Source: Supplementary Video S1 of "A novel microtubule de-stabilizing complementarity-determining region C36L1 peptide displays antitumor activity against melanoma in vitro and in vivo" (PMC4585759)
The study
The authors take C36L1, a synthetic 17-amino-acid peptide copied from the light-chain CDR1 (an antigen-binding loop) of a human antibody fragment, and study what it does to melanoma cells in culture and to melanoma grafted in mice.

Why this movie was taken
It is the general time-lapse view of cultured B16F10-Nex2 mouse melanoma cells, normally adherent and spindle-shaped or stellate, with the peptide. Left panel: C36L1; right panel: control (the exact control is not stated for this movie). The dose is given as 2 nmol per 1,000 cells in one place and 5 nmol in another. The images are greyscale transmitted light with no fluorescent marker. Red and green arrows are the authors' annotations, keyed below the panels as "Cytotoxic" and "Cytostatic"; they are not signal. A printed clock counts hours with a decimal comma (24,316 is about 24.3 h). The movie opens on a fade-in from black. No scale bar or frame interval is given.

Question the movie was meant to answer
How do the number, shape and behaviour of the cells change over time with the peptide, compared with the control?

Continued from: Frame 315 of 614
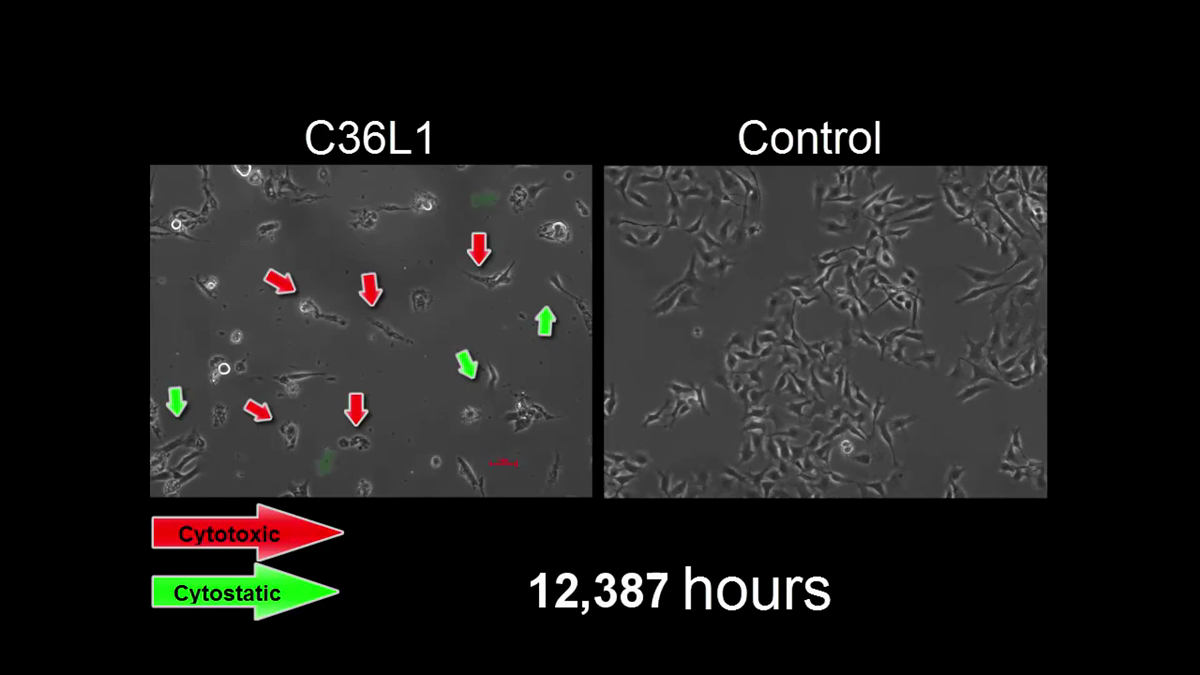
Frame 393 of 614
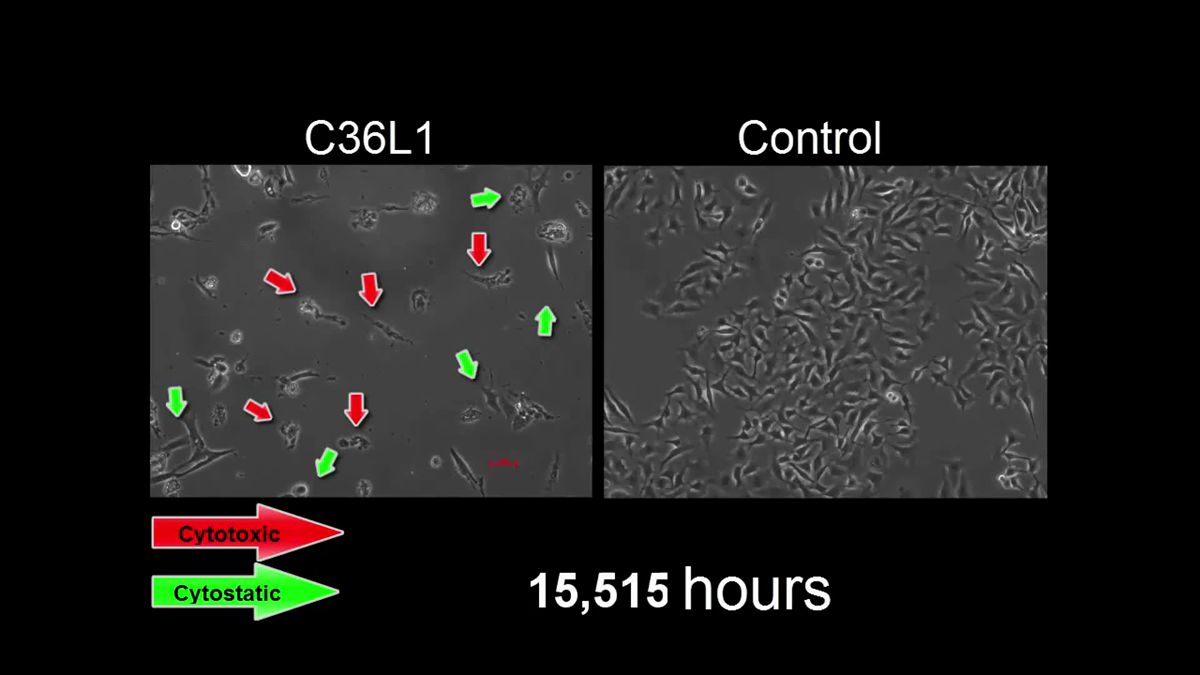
Control cells pass through a cluster of divisions while the C36L1-treated survivors mostly change shape. Around 13.9 h, roughly ten control cells are round or paired on both sides of the bare gap. Half an hour later most have flattened, as daughters do when they re-adhere. The clustering in time suggests partly synchronised cycles. Together with crawling, this fills gaps and thickens the sheet. One irregular bright control cell instead persists from 13.9 h and turns small and grainy, so it is probably dying; some death occurs without the peptide.

In the treated field, the round sister left of centre stays rounded until about 14.6 h, more than three hours in all, then opens into irregular lobes against its grainy neighbours. Control cells round, divide and flatten in well under an hour, so this is either prolonged rounding or poor re-adhesion, with no new cleavage seen. A cell at the lower edge rounds abruptly at about 14.5 h and is still round at 15.5 h. Lower-left cells stretch into long, branched arms, and the lower-right spindle rejoins its clump as a star-shaped cell, which needs working adhesions and cytoskeleton. Survival without obvious expansion fits "Cytostatic", but entry and exit at the edges prevent proof. The "Cytotoxic" remnants stay put.

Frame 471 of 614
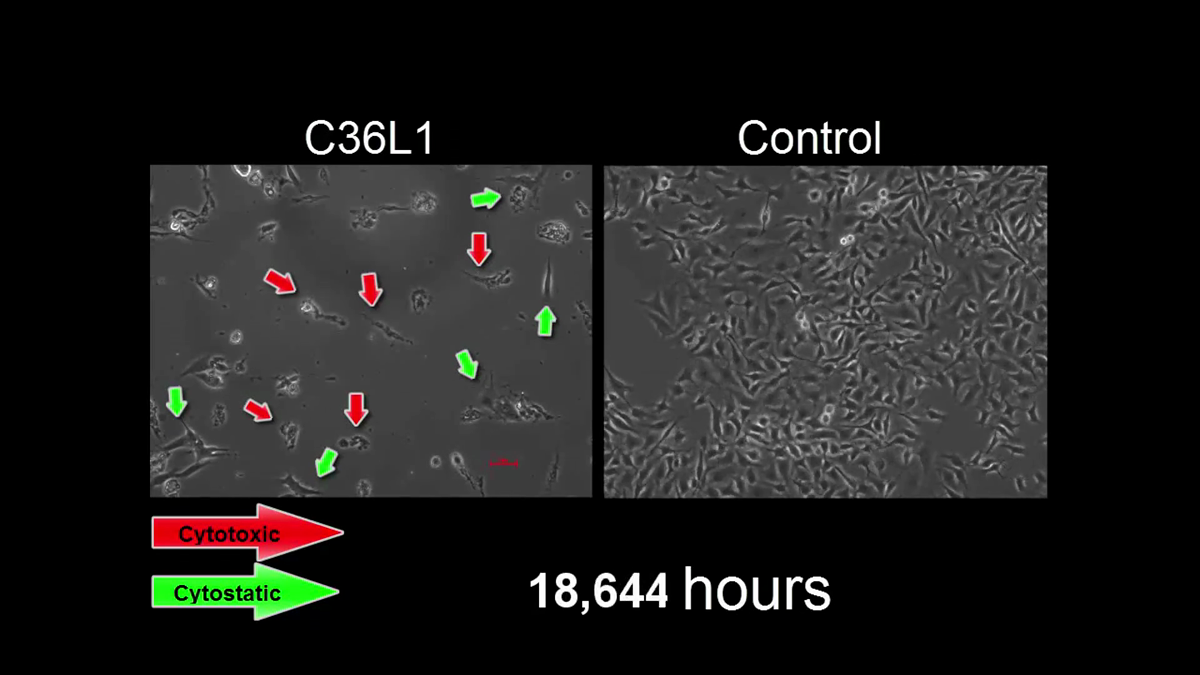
Control cells keep dividing and moving into open space, while C36L1-treated cells lose another survivor without visibly expanding. Bright control doublets appear at new sites through the interval and then flatten, and much of the bare gap between the central and right-hand groups closes by about 17.6 h. Because mitoses are spread over these hours, the earlier wave was probably only loosely synchronised. Several fresh pairs at 18.6 h show that crowding has not stopped division.

In the peptide field, the smooth spindle near the left-centre, a daughter of the 5 h division, collapses between 18.1 and 18.6 h into a compact clump, resembling earlier injuries. Injury can therefore come late, and motility does not guarantee survival. The rounded cell at the lower edge passes through a two-lobed form at about 15.7–15.8 h, then flattens into what look like two abutting shapes. That may be a division, but the field edge cuts it and two separate cells are not certain. The clump left of centre sends out broad, flat arms, so at least one cell there re-adheres.

Lower-left cells still rearrange their arms. At the lower margin, another smooth spindle, which sits on a beaded strand, draws up into a rounded body by 18.6 h; this could be mitotic rounding or injury. The "Cytotoxic" remnants remain fixed.

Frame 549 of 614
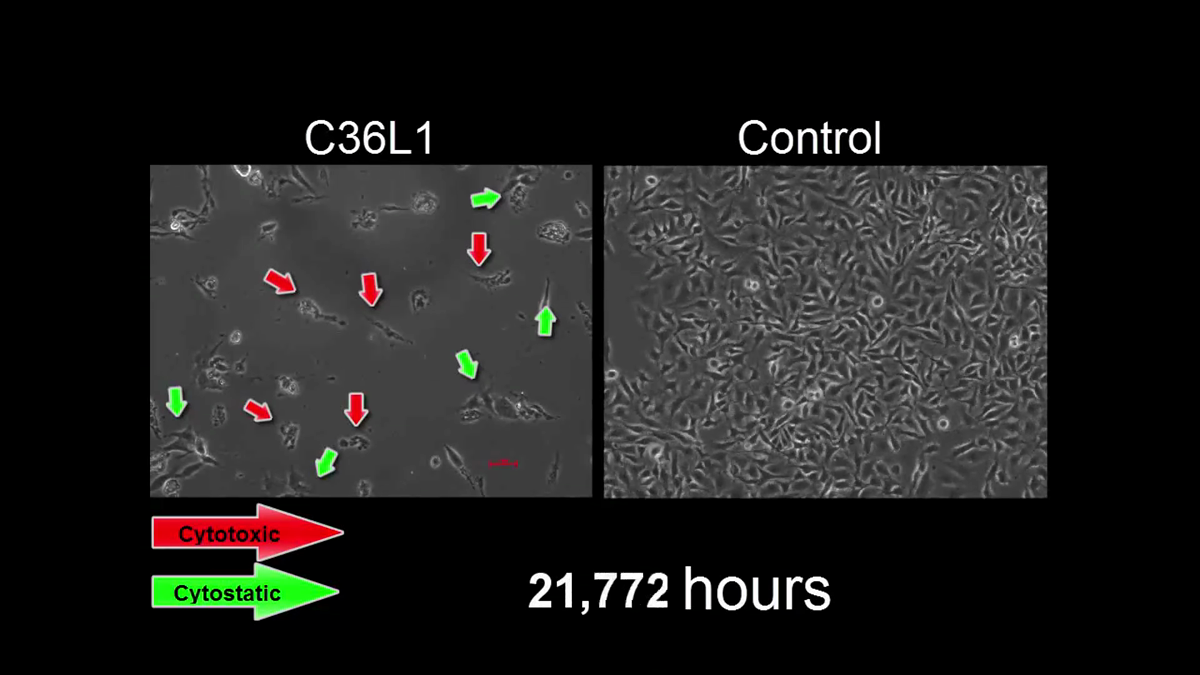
The control population is closing into a nearly continuous sheet, covering about 95% of its field, while C36L1-treated survivors remodel without a comparable gain in numbers. Bright mitotic-looking control cells and pairs recur at changing sites throughout; fewer stand out after about 21 h, but new ones still appear at 21.8 h. Neighbour contact has therefore not arrested division, consistent with the weak contact inhibition common in tumour lines.

In the peptide field, the rounded cell at the lower margin seems to try to divide and fail. It brightens, shows two lobes at about 19.1–19.3 h, becomes a single round body again, and lengthens back into one spindle by 21.8 h. It stays rounded for nearly three hours without leaving two daughters, whereas control cells do all of this in well under an hour. The likeliest reading is a cleavage attempt that regressed, though blebbing could also give brief lobes. Microtubule depolymerisation is reported for C36L1 (PMC6355703) and could produce such a failure, but no marker here shows the spindle.

Among the lower-left cells, one draws in its long arms to a bright, compact body from about 19.3 to 21.3 h, then starts to reopen. Smooth spread cells become more apparent at the upper edge, perhaps by entry. The "Cytotoxic" remnants stay fixed, showing no recovery.

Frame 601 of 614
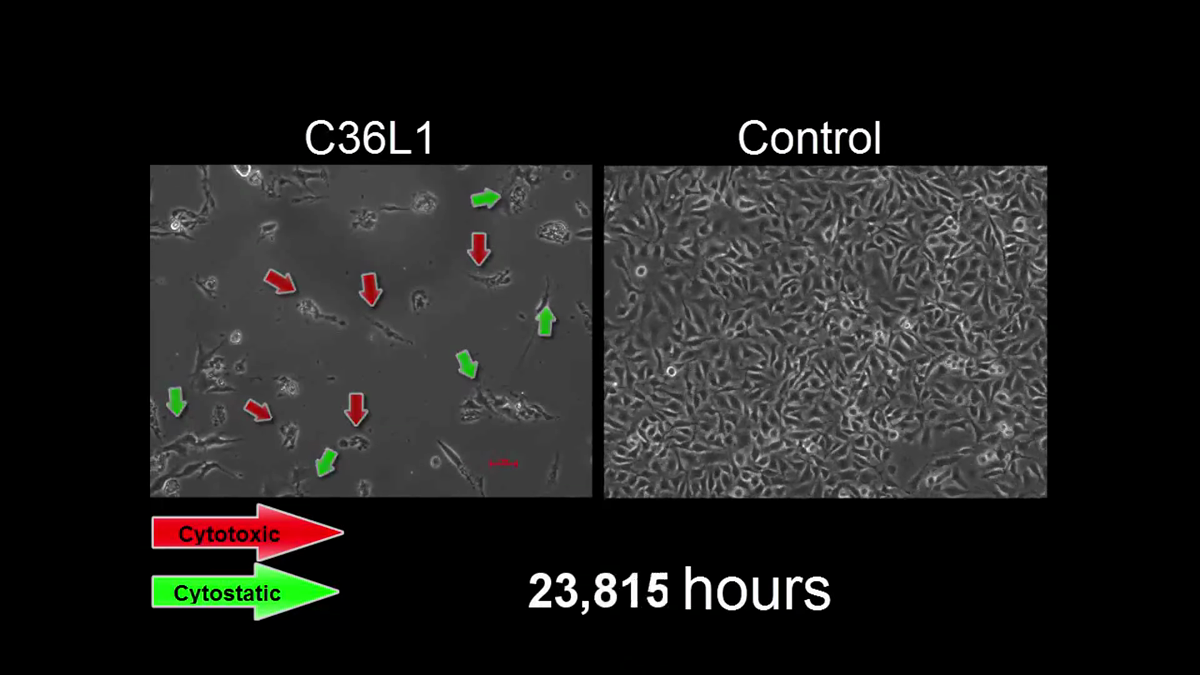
Control cells are still multiplying at nearly 24 h, while the C36L1-treated field remains sparse. Somewhat fewer control cells are rounded at 22.4 h than around 22.9 h, when more bright single cells and doublets appear across the sheet. Most soon give way to flatter cells as new ones round elsewhere, fitting asynchronous mitosis and respreading. Control cells also fill much of the bare left margin, probably by both crawling and division. The lower-right gap persists with a changing outline, so the sheet is mobile and not fully closed.

In the peptide field, the lower-left cells stretch into long, nearly parallel spindles, including the region that had drawn up into a compact body. The right-hand "Cytostatic" cell sends a very thin process toward the clump below. Actin, adhesions and probably some microtubules therefore still work in these cells. The "Cytotoxic" remnants do not recover. No new daughter pair is clear in this interval. Early injury, loss of some daughters after division, and few late divisions together best explain the deficit, but entry and exit at the edges, and the lack of viability or cell-cycle markers, leave death mode and true arrest unproved.

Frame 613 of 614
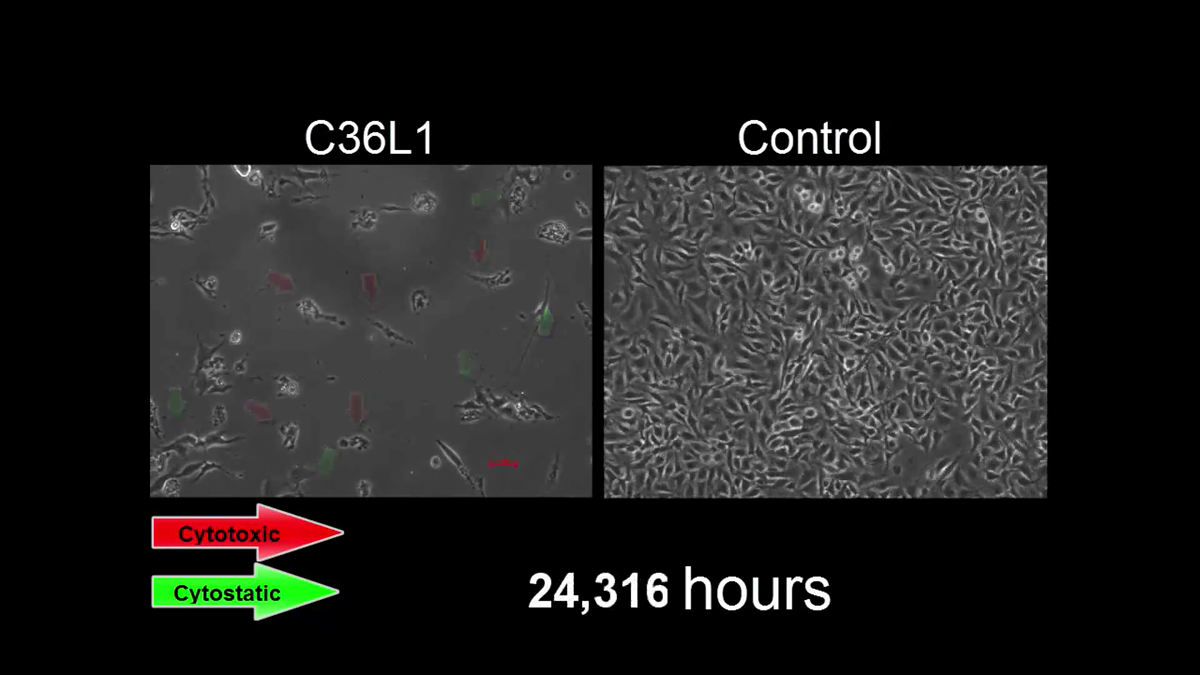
The control B16F10-Nex2 cells keep entering and leaving mitosis, while the C36L1-treated cells hold nearly still. At 23.8 h the rounded control cells are scattered; by 24.2–24.3 h those have flattened or moved away, and a group of bright singles and doublets appears in the upper-central sheet, probably neighbours dividing close together.

In the peptide field, the "Cytotoxic" remnants keep their grainy outlines, and the "Cytostatic" right-hand cell keeps its thin process. The spindle at the lower margin stays smooth and attached, so some cells probably survive, but no new daughters appear in these last minutes.

The control has gone from several dozen cells to roughly 650, about three doublings, and now covers almost its whole field; the treated field is still about one-third covered, remnants included. Three doublings in a day is faster than B16 lines usually divide, and immigration alone should not raise density so evenly. Rounding to cleavage also looked quick by the clock, in some treated cells as well as controls, so the printed hours may understate elapsed time in both panels. The contrast supports injury plus poor net expansion, but not a precise growth rate, a death mechanism or proven arrest.

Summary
B16F10-Nex2 melanoma cells live attached: adhesions and cytoskeleton hold them spread, actin-driven protrusion moves them, and they round up to divide and then respread. At 0–0.4 h both populations are sparse and mostly spread, and a control cell completes division.

C36L1-treated cells diverge from about 2 h, when an upper cluster turns granular; one end collapses by about 3 h. Between 4 and 5.6 h several arrowed cells retract, shrink or break into beaded remnants that stay in place to 24.3 h. Adhesion loss and cortical contraction probably contribute, but are inferred. Yet treated cells still divide: at least five do so, at about 1 h (two), 5 h and 8.2–8.5 h (two). Some daughters then turn granular, one of them after many hours of crawling (18.6 h). Later rounding is long: one cell stays round for more than three hours from about 11.3 h, and another, at 18.6–21.5 h, becomes briefly two-lobed and returns to one spindle.

Control cells round, form doublets and flatten in well under an hour. Their groups thicken by 9.1 h, merge by 18–20 h, and form a nearly continuous sheet by 24.3 h, still dividing.

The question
The movie answers this partly. Its clear result is the contrast in number: control cells go from several dozen to roughly 650 and from about 21% to nearly full coverage, while the peptide field stays about one-third covered, remnants included (frames 15, 233, 471, 613). Shape changes are also clear: many treated cells become shrunken, granular remnants (frames 93–233), whereas most control cells stay smooth and spread between divisions. Behaviour splits within the treated population, with inert remnants beside motile survivors (frames 315–601).

Early injury, loss of some daughters and few late divisions best explain the deficit. "Cytotoxic" is plausible but lacks a viability marker. "Cytostatic" is weaker: one such cell arose from a division at about 8 h, and cells cross the field edges. One field per condition, an unspecified control and a clock that may understate elapsed time limit the comparison.

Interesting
1. Neighbouring treated cells, and even sisters, have different fates, and injury can come late. Cell-cycle stage, peptide uptake or target level could set sensitivity. The heterogeneity is clear; its cause is unknown. Test by tracking single cells with a FUCCI cycle reporter, labelled C36L1 and a death dye, then regrowing survivors after washout.

2. Dead-looking remnants stay in place for up to about 19 h. Residual adhesions or retraction fibres may hold them, or the cells may be alive but paralysed. Their persistence is clear; their viability is not. Test with propidium iodide, annexin V, a caspase reporter, adhesion staining and caspase inhibition.

3. Every clear treated division falls before about 8.5 h; later rounding is prolonged and leaves no certain daughters. A cytoskeletal effect that builds up could explain this: C36L1 is reported to depolymerise microtubules in melanoma cells (PMC6355703). Slow re-adhesion or low density are alternatives. I am confident of the sequence in these few cells and unsure of the cause. Test with live tubulin and histone markers, counts of nuclei and DNA content, and untreated controls kept equally sparse.

